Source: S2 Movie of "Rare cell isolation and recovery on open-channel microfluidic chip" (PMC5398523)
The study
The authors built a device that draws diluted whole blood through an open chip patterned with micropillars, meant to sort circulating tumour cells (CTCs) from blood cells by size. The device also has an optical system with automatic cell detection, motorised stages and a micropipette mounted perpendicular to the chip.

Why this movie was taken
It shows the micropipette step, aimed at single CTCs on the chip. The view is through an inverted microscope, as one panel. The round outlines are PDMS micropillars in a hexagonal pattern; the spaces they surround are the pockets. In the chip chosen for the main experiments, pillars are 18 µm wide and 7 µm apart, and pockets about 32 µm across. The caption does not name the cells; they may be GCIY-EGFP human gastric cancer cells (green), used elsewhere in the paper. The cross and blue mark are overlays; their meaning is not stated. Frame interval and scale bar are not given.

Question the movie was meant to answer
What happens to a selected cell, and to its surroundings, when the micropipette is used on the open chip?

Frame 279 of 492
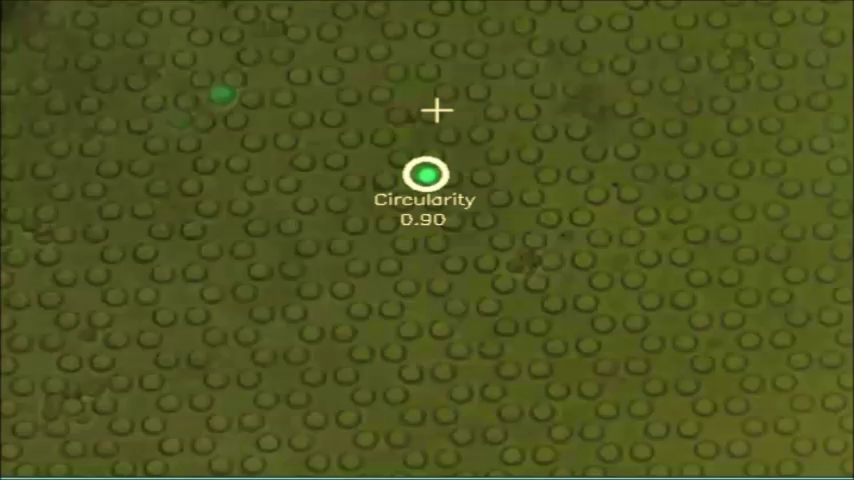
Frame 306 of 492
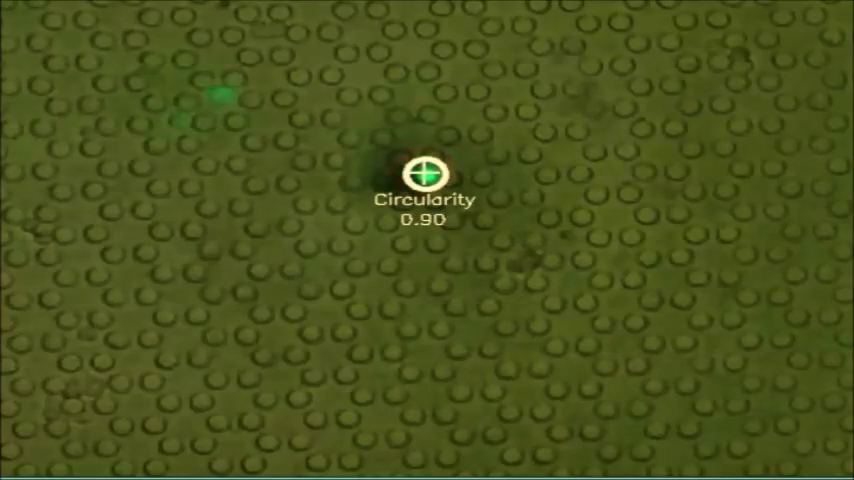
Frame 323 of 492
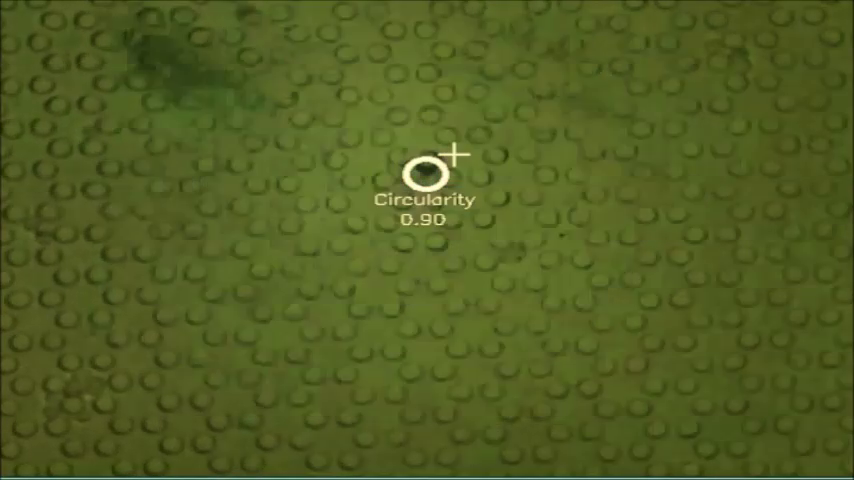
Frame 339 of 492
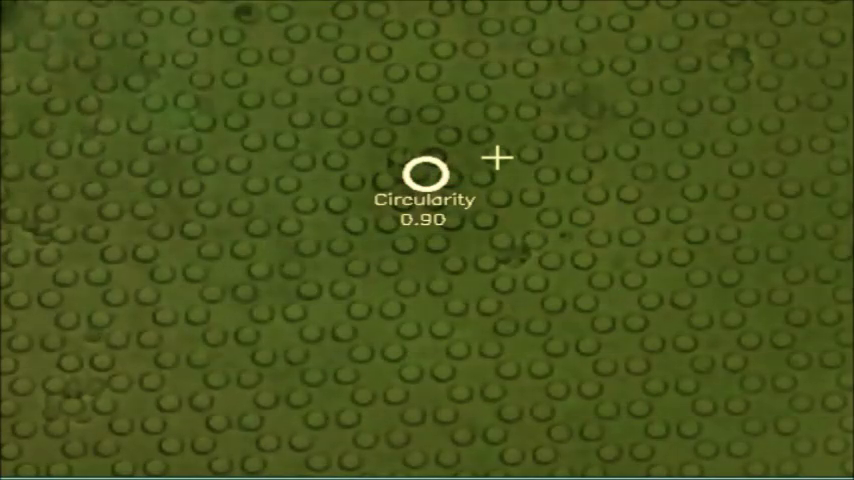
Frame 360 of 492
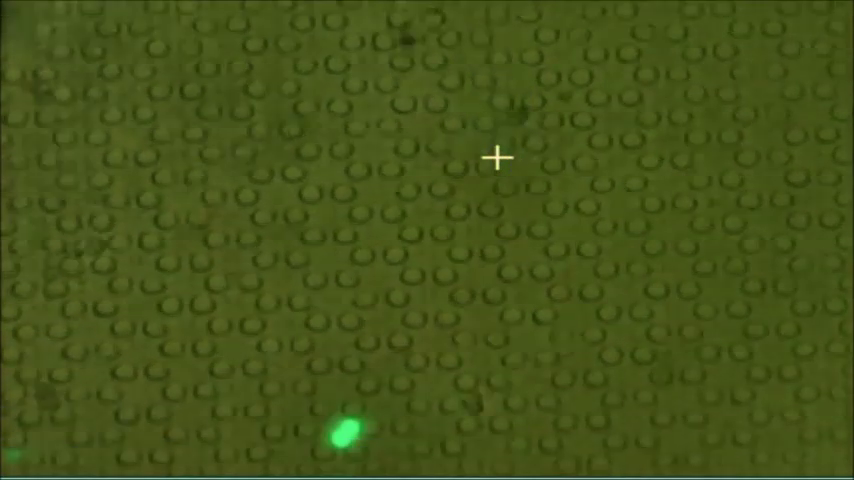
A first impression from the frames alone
One pick removes an unselected dim cell but leaves part of the fainter patch beside it. Seen: the dim cell shifts toward the tip when the disturbance starts (308-322) and is absent from its site at 336-339, with pillars there back in view. The fainter neighbouring patch remains, weaker. This is the clearest failure of single-cell selectivity. Inference: the different fates of two nearby signals suggest unequal holding; the cell was loose, whereas the patch may be stuck material or a deeper cell. The cell may have been aspirated, washed away during tip withdrawal, or lysed. Its failure to earn a software ring also means the count of picked cells could be wrong.

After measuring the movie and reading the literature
Picking one cell also removes an unselected neighbour
In one of six picks, a dim unselected cell about 170 µm from the target disappeared as the glass pipette lifted away, and two other bystander cells were shifted about 15-20 µm in other picks, although four of seven bystander exposures left the cell in place.

What could not be tested comes first. The movie does not show the pipette's contents, adjoining fields or other heights, so where the lost cell went, and what force moved it, are inferred.

The observation itself holds. Before the fourth of six picks, a dim green cell sits steadily about 170 µm from the target with a contrast of 60-73 units. While the tip is down it is blurred and shifted but still there. Across frames 322-324, as the tip lifts, it goes, and nothing above 7 units is left at its site through frame 351, although the pillars are back within a pixel. The fainter patch remains at under half its contrast and travels with the chip in the next pan.

The first reading needs two corrections. The shift toward the tip is mainly shared by the pillars, so it is mostly deformation or optics. And the loss belongs to lift-off, not the press. The tip's shadow withdraws close by the cell.

Other cells give mixed support. Of seven bystander exposures, one cell was lost, two were displaced and four stayed roughly in place. After pick 1, the second cell, ~330 µm off, jumped while its pillars stayed still. In the last pick a left-edge cell, ~350 µm off, moved at the press, by 17 px against 3 px for pillars, and ended about 15 µm away. That timing goes against lift-off as the only cause. Bystanders at ~250-270 µm stayed while these farther ones moved, and the patch under the approaching tip partly remained, so distance and tip route do not explain the pattern alone. I keep the wider claim: the pick physically dislodged the dim cell (about 0.85), through tip contact or moving liquid, with the share of each untested. The loose-cell versus stuck-patch idea is likewise untested. The dim cell fell below the software's threshold, 9 pixels against 315 for the target, which explains the absent ring.

The paper does not report it. It argues that separate pockets allow picking with minimum white cells, and its Fig 4a shows only pick 1, cropped; Figs 1-3 and S1-S3 show nothing of it. Neighbour removal is a known limit of micropipette sorting, with reach of 34-70 µm and wells set 100 µm apart in PMC4746594. What remains new is a longer reach in one movie, from one loss and two shifts. This is a caution for users, of modest interest.

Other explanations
1. Defocus or drift hides a cell that stayed (0.05): against, pillars are in register and the patch is still detected; a height change of the cell alone cannot be excluded, which I count as dislodgement.
2. Compression or colour balance erases it (0.03): against, background rises 11 to 14 while the cell's contrast was 60-73, and it stays absent through the stage pan.
3. Edit or skipped time (0.05): 307 and 323 are abrupt changes; pillars match on both sides, but time between frames is unknown.
4. Lysis (about 0.1): a broad weak green remains, but green totals double with overlay/colour change alone (22,488 at 263, 43,280 at 290), so this measurement neither supports nor excludes it.
5. The 307-322 shift is the cell being sucked to the tip: mostly not; pillars shift the same way, and in pick 5 the left-edge cell shifts about 7 px and returns.
6. Unequal holding, loose cell versus stuck patch: plausible, untested. The patch may be residue, a deeper cell or partly smear of the lost cell, and it lost over half its contrast.

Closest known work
PMC4746594 (opened): automated micropipette sorting. Same: removal of unselected neighbours is a recognised limit; spatial resolution 34 ± 4 µm for a 30 µm pipette and ~70 µm for a 70 µm one; microwells spaced 100 µm 'to avoid picking unselected cells from the neighboring wells'; 25 ± 2 unlabelled cells per labelled one from a dense suspension. Differs: Petri dish or microwells, and tens of µm of reach. Left as new: one loss at ~170 µm and two displacements at ~330-350 µm on an open pillar chip. PMC4208850, PMC2958835, PMC10514859 were seen as abstract openings only and used for no claim. The search covered PubMed Central titles and abstracts only.

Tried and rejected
Lift-off as the sole cause: rejected, the left-edge cell moved at 469-470 during the press. Tip must pass over a cell: not needed, the second cell was off the visible route, and the patch under the approach partly stayed. Distance alone: rejected, ~250-270 µm bystanders stayed while ~330-350 µm ones moved; one at ~335 µm also stayed. Shift at 307-322 as cell motion: mostly matched by pillars. Green totals as a lysis test: unusable. Lost cell found in the later pan: none seen; the left-edge green spot enters from below at frame 360, identity unlikely but not excluded. Wrong cell counts in the paper: cannot be judged; the missing ring is explained by the threshold.

